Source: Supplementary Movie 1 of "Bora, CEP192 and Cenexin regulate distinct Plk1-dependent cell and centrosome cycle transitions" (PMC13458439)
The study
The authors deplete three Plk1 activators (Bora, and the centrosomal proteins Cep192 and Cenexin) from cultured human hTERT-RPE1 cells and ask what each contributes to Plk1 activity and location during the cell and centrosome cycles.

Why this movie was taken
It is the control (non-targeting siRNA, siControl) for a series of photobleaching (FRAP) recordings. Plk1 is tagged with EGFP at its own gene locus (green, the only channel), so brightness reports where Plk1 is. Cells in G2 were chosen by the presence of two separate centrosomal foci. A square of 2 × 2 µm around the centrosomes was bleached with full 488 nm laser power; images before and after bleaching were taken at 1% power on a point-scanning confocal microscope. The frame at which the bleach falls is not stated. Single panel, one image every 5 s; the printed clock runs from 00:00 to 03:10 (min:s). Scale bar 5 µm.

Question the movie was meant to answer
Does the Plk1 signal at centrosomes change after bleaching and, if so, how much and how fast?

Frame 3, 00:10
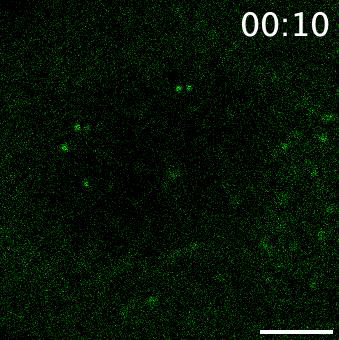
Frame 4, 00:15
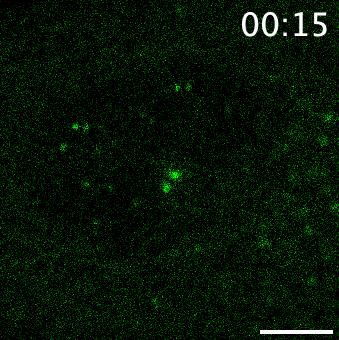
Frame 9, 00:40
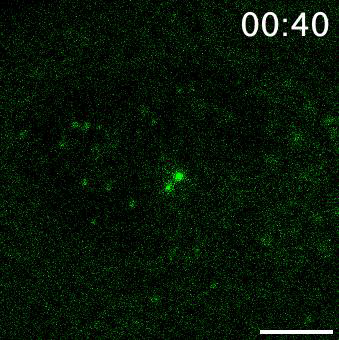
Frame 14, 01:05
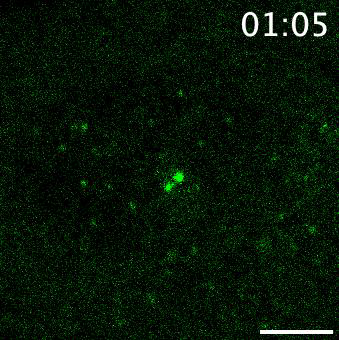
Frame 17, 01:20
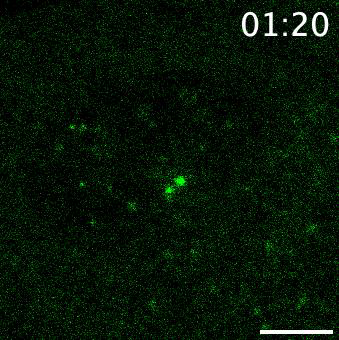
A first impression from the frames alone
The wide bleach acts as an accidental nuclear FRAP/FLIP: kinetochore-like Plk1 exchanges in tens of seconds, but the nuclear pool is not refilled in 3 min. Seen: spots that survive the bleach stay sharp but fall from about 85-90% to about 40% within 30 s. Bleached spots rise from about 10% to about 30%, so the two groups converge. Both centrosomes recover to about 90% or more, while the oval stays darker than the cytoplasm to the end. Inference: kinetochore-like sites release and rebind Plk1 quickly, but in G2 the nuclear and cytoplasmic pools mix far more slowly than Plk1 exchanges at either site. Plk1 activated at centrosomes by Cep192 might then reach kinetochores only slowly, leaving room for a separate nuclear activation route. That last step is speculation and bears on the study's question. Brightness does not report activity.

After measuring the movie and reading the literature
Nuclear Plk1 dots exchange fast; nucleus refills slowly
In one control cell, a bleach aimed at the centrosomes also dimmed most of the nucleus; Plk1 dots inside it settled within about half a minute at a similar low brightness while the nucleus stayed dim for three minutes, which suggests fast turnover at the dots and slow mixing with the cytoplasm, though a second control cell showed only partial levelling of the dots.

The tests that would settle the main claim could not be run: a nuclear-envelope or centromere marker, a whole-nucleus bleach, and a single-spot bleach in an unbleached nucleus. One measurement came out against it: in siCep192 the bleached zone returned to about 0.9 of its surroundings within a minute, though no nuclear border can be drawn there.

In G2, Plk1 sits on centrosomes, on nuclear spots that are probably kinetochores, and in the fluid around them. The authors bleached around the centrosomes and measured only those. The bleach dimmed most of a nucleus-sized oval, which gives an unplanned test of the nuclear pool.

The reported pattern is there. In this one cell, two clean survivors (a third by hand) began at 0.92, reached 0.49 in 10 s and ended at 0.34. Thirteen bleached spots rose from 0.06 to 0.31 in 20 s and ended at 0.26. Centrosomes regained 1.08 and 0.90. Nucleoplasm settled near 0.54, cytoplasm at 0.82; their ratio rose only from 0.60 to 0.67. Refilling is slow, not absent.

Imaging bleach is not the cause: the frame median is flat, and 25 spots in the Plk1-inhibitor movie, whose nucleoplasm was hardly bleached, kept 0.94. The survivor fall repeats clearly in DMSO (0.90 to 0.58), probably in siCep192, where the two pre-bleach frames already differ, and weakly in siCenexin.

Other results limit the reading. Survivors and bleached spots nearly met only in the main movie. In DMSO they ended at 0.58 and 0.30, in siCenexin at 0.69 and 0.41, in the double depletion at 0.69 and 0.33. So a slow fraction, or spots of mixed kind, is likely. Spots in siControl and siCep192 also ended below their nucleoplasm. I therefore keep only that part of the spot-bound Plk1 exchanges in tens of seconds.

Slow mixing of nucleus and cytoplasm was seen in 2 of 3 cells measured (siControl, DMSO), with slopes of 0.036 and 0.054 per min, partly from cytoplasmic decline. Bleached Plk1 held inside the nucleus would look the same. The last step, that centrosome-activated Plk1 reaches kinetochores too slowly, is untested: brightness is not activity.

The source paper plots only centrosomes; Fig. 2 shows the other spots dimming without comment. Supplementary Fig. S2 was not available. Nearest opened work places early G2 Plk1 activity in the nucleus and Plk1 on G2 centromeres. Nine searches found no measured nucleus-cytoplasm exchange of Plk1 in G2; that is a limited search. The recordings also warn that the bleach reaches far beyond the stated 2 µm square.

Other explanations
1) Imaging bleach dims survivors: against, flat frame median and 0.94 retained in Plk1i; about 3%. 2) Focus change or nuclear rotation: spots drift, but survivors fall while bleached spots rise in the same frames, and DMSO repeats it; about 7%. 3) Reversible EGFP dark state: may add to the whole-field dip at frame 3 and the first rise, cannot make survivors fall; about 10% as main cause of the rise. 4) Bleached Plk1 held on nuclear structures, rather than slow import, keeps the oval dark: not excluded, about 20%. 5) Fast import, dark oval due to something else: siCep192 would fit (ratio 0.88 by frame 8), siControl and DMSO do not; about 15%. 6) Plk1 inhibition freezes kinetochore exchange: cannot be told, because that nucleus was hardly bleached. 7) Spots have a large immobile fraction: fits the persistent gap in DMSO, siCenexin and double depletion; coexists with a fast part; about 35% as an important component.

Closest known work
Nearest opened: PMC4462105 (passages): in G2, stable phosphorylation of Plk1 probes appears first in the nucleus, probe diffusion excluded as cause; same question of a separate nuclear Plk1, no photobleaching passage found. What is left as new is the time scale: partial exchange at G2 nuclear spots in tens of seconds against nuclear refilling of only a few percent per minute, in 2 cells. PMC2263035 (passages): Plk1 reaches G2 centromeres through PBIP1; supports spot identity, no FRAP found. PMC8755526 (passages): dimerisation limits nuclear entry of PLK1 in G2; no exchange rate found. PMC4918322 (opened, no FRAP match) and PMC4513279 (opened, only MCAK turnover). PMC8942963 (abstract opening only): FRAP of other kinetochore proteins in DT40. From memory, unchecked: earlier FRAP of human Plk1 at centrosomes and mitotic kinetochores with turnover in seconds.

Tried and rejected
First automatic spot detection had a faulty text mask and returned noise peaks; replaced in a check. Claim that Plk1 inhibition freezes kinetochore exchange: rejected, that nucleus was scarcely bleached. Claim that spots in all movies converge to one level: rejected, gaps persist in 3 movies. siCep192 nucleus could only be outlined from the bleach itself, so its fast refilling is neither a clean counterexample nor support. Double-depletion movie is clipped at zero. Late falls of T1/T2 not used because of drift. Fits with very wide intervals not used.

